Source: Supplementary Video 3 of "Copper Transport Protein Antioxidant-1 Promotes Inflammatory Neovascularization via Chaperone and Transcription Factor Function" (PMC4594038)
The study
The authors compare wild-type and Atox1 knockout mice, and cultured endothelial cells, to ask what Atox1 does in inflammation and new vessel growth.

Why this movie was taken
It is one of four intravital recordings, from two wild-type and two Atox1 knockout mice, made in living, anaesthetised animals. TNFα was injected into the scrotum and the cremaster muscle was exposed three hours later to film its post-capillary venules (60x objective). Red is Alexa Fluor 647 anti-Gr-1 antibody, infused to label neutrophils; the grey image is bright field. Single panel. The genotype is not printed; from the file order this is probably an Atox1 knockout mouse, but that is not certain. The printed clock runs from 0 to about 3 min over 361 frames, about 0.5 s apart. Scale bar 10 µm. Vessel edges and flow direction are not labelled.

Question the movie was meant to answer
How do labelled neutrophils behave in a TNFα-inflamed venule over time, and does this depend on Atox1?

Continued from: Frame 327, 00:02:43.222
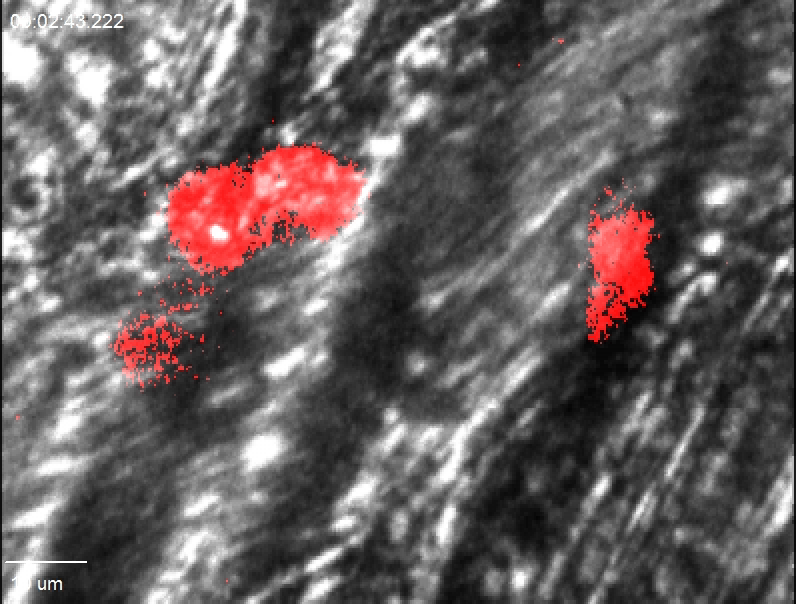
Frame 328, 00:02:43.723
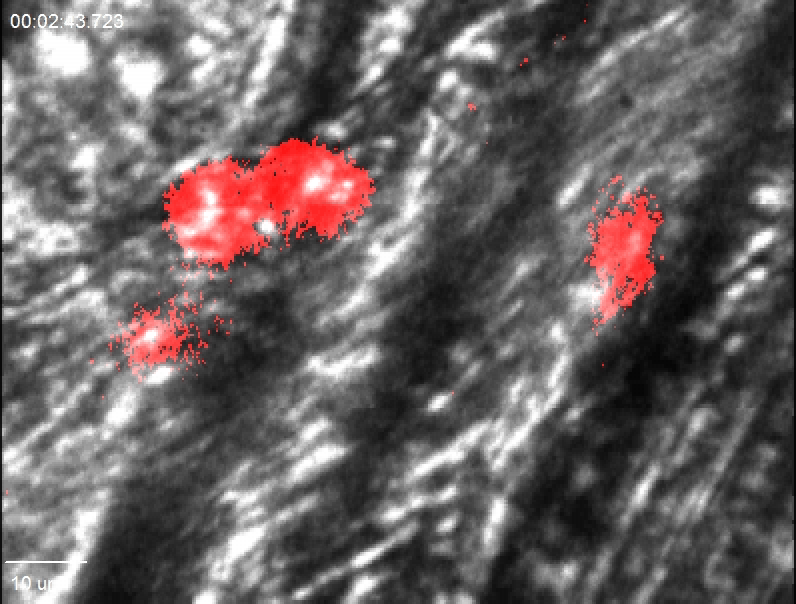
The attached leukocytes stay put while the muscle around them moves, so this half second shows the tissue's mechanics more than cell behaviour. Several bright-field landmarks, including those above the leading pair and near the right-hand muscle, shift together by about 5.5 µm, yet the Gr-1-positive bodies move only about 1 µm. This is the third such jerk since 2:40, so a breath or twitch is the likely cause. The cells could lie in a layer that moves less, but at 1:58 the reverse happened and the cells jumped while landmarks stayed still. Channels recorded at slightly different moments therefore explain both better. Landmarks remain a fair drift control between jerks, but not in these single frames.

The leading body's far end gains about 1 µm and its underside hollow partly fills, while its upper cleft persists. That is too quick for crawling, but still suits two touching neutrophils. The follower stays sparse, and the cell beside the muscle becomes patchier and loses its lower tip, as expected from a small depth shift. Neither detachment nor transmigration is shown.

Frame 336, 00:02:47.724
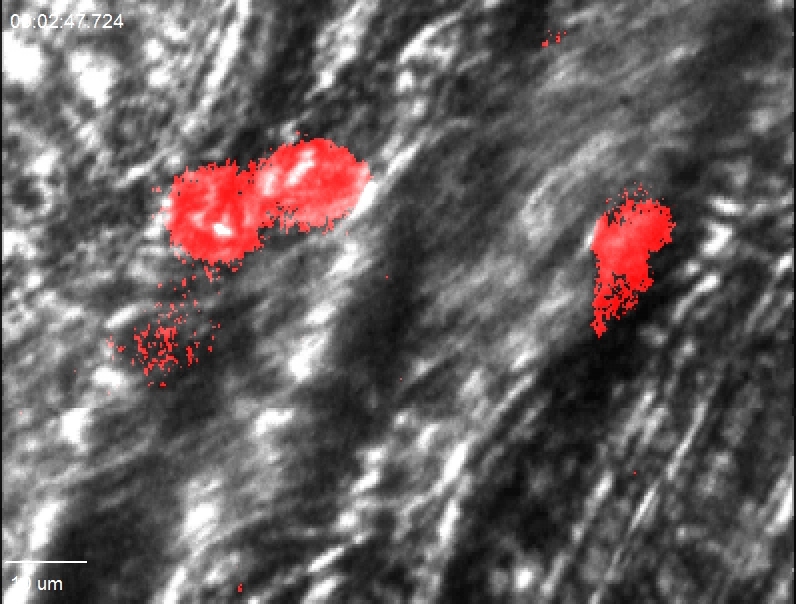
The leading pair and follower make no clear net progress over these 4 s, but the cell beside the muscle keeps crawling. Its front gains about 1.5–2 µm, continuing its earlier direction, while nearby landmarks stay within about a micrometre once the previous jerk has reset. Its broad head and tapered tail suit a polarised neutrophil.

Rhythmic tissue motion still governs which cells can be seen. The follower fills in at about 2:44.2, 2:45.7 and 2:47.2 and thins in between, always in place. This continues the earlier 1.5 s rhythm and makes periodic defocus, probably from breathing, more convincing than detachment or transmigration. Each return is weaker than the last, so a slower drift out of focus is probably added. The muscle-side cell is fuller at 2:46.2 and 2:47.7, when the follower is sparse, again suggesting different depths.

The leading pair keeps its two rounded bodies, each about 11–13 µm across, joined by a slightly narrower neck, so two touching cells remain the better reading.

Within the first half second the bright-field landmarks shift back about 6 µm, undoing the previous jump, while the leukocytes barely move. A brief twitch with slightly mistimed channels fits better than lasting tissue displacement.

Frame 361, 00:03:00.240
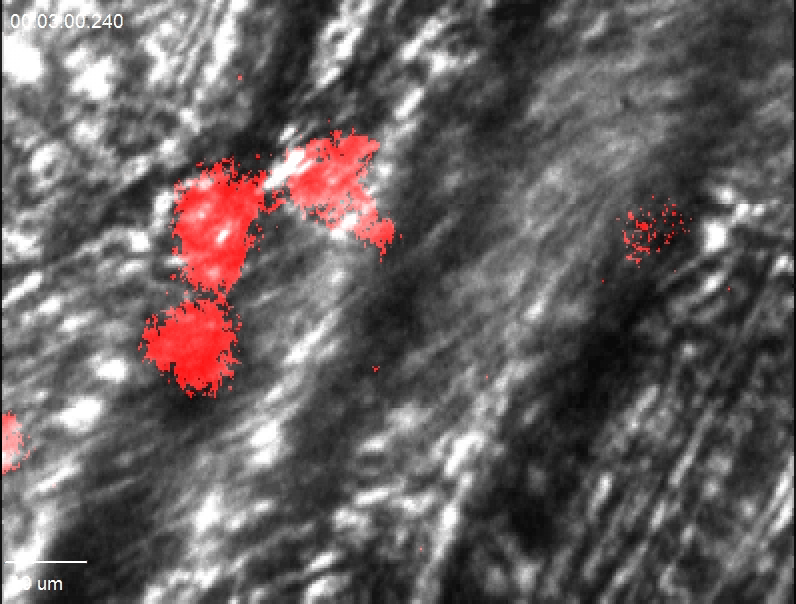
The muscle-side leukocyte crawls on until a longer depth shift hides it. By about 2:54 its front has gained another 3 µm and its tail has narrowed, roughly 20–25 µm/min with nearby landmarks steady to within about a micrometre. This favours active, polarised migration, with possible help from flow.

Until then the follower keeps flickering and nearly disappears. At several moments, about 2:49, 2:52 and 2:54, it and the muscle-side cell dim together, so their opposite phases seen earlier are not a fixed rule. From about 2:56 the follower fills in roughly in place and is still compact, 11–12 µm across, at 3:00; the muscle-side cell thins to specks over the same period. A shift of the focal plane between cells at different depths fits this best.

The leading pair's neck thins to a few specks, strengthening the case for two touching neutrophils. The left one lengthens about 3–4 µm toward the follower, mostly between 2:54 and 2:56, and the right one gains a side point about 4 µm long that persists to the end. Actin-driven protrusion could produce both, but hidden parts may simply have come into view. The signal appearing behind the follower could be an arriving or a refocused cell.

The recording ends with adhesion and crawling supported, transmigration undemonstrated, and no test of Atox1 without the other mice.

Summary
In a TNFα-inflamed venule, activated endothelium typically slows neutrophils with selectins, then holds them through ICAM-1 and β2 integrins so they can spread and crawl. Gr-1-labelled leukocytes, probably mostly neutrophils, are already present at 0:00, so their capture is not seen. They mostly stay attached, reshape and crawl in a shared direction. From about 0:33 to 1:01 the upper oval cell advances about 10 µm, near 20 µm/min, its rear keeping up with its front, as actin protrusion coupled to rear contraction would produce. The lower cell appears to choose between two lobes by about 1:01. From about 1:28 to 1:55 a follower closes on a leading body along a similar path, with front speeds reaching about 20 µm/min. That pair slows near 2:20–2:28, then partly resumes. From about 2:32 to 2:54 a polarised cell beside the muscle crawls about 7 µm, again near 20 µm/min. By 3:00 the leading body looks like two touching cells. Several cells fade and some return, notably the follower at about 1.5 s intervals between 2:40 and 2:47, probably through breathing-related depth movement. Brief tissue twitches shift the scene by several micrometres and reverse, usually within half a second; these are not migration. Detachment and transmigration are not demonstrated.

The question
Partly for behaviour; not for Atox1. The labelled cells mainly adhere, change shape and crawl slowly. Frames from 0:33 to 1:01 and from 2:32 to 2:54 give the best crawling evidence, and those from 1:28 to 1:55 show follower and leader advancing. Defocus makes counts and long tracks insecure, and the vessel wall and flow are unmarked. Cell-sized rolling is not seen; Video 1, sampled at the same rate, does show round cells moving a few micrometres per frame, so slow rolling would have been visible here, though faster rolling would not.

The recordings fall into two kinds. In this one and Video 4, nearly nine in ten labelled cell-sized bodies stay in place for 10 s, about three per frame, and many are elongated. In Videos 1 and 2 the bodies are rounder and fewer stay, under one per frame. Atox1 loss lowered VCAM-1 and macrophage recruitment in mouse wounds (PMC5036036), so weaker adhesion would be expected in knockouts. If file order gives the genotype, these recordings show the opposite; this movie may equally be a wild-type animal. Confirmed genotypes and measurements from more animals are needed.

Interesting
1. The follower takes a path close to the leader's (about 1:28–1:55, still adjacent at 3:00), and separate cells crawl the same way. They may share an adhesive track, or the leader may leave attractant. Shared direction: fairly sure; signalling: low, since flow could align them. Test with ICAM-1 or chemokine staining, flow tracking, and LTB4-receptor or CXCR2 blockade.

2. The lower cell seems to keep one of two competing lobes (0:48–1:01), and the central cell appears to turn (1:24–1:40). This suggests repeated choice of a leading edge during crawling. Confidence is moderate for the first and low for the second, because depth changes mimic reshaping. Test with fast three-dimensional imaging of an F-actin reporter, with and without Rac or myosin inhibition.

3. The follower and the muscle-side cell brighten and fade in opposite phase at several moments (2:40–2:47 and again from 2:56), though they dim together around 2:49–2:54. They may occupy different depths, perhaps opposite walls or either side of the endothelium. Different depths: moderately sure; which side: unknown. Test with labelled PECAM-1 and basement membrane, breathing-gated z-stacks and unthresholded fluorescence.

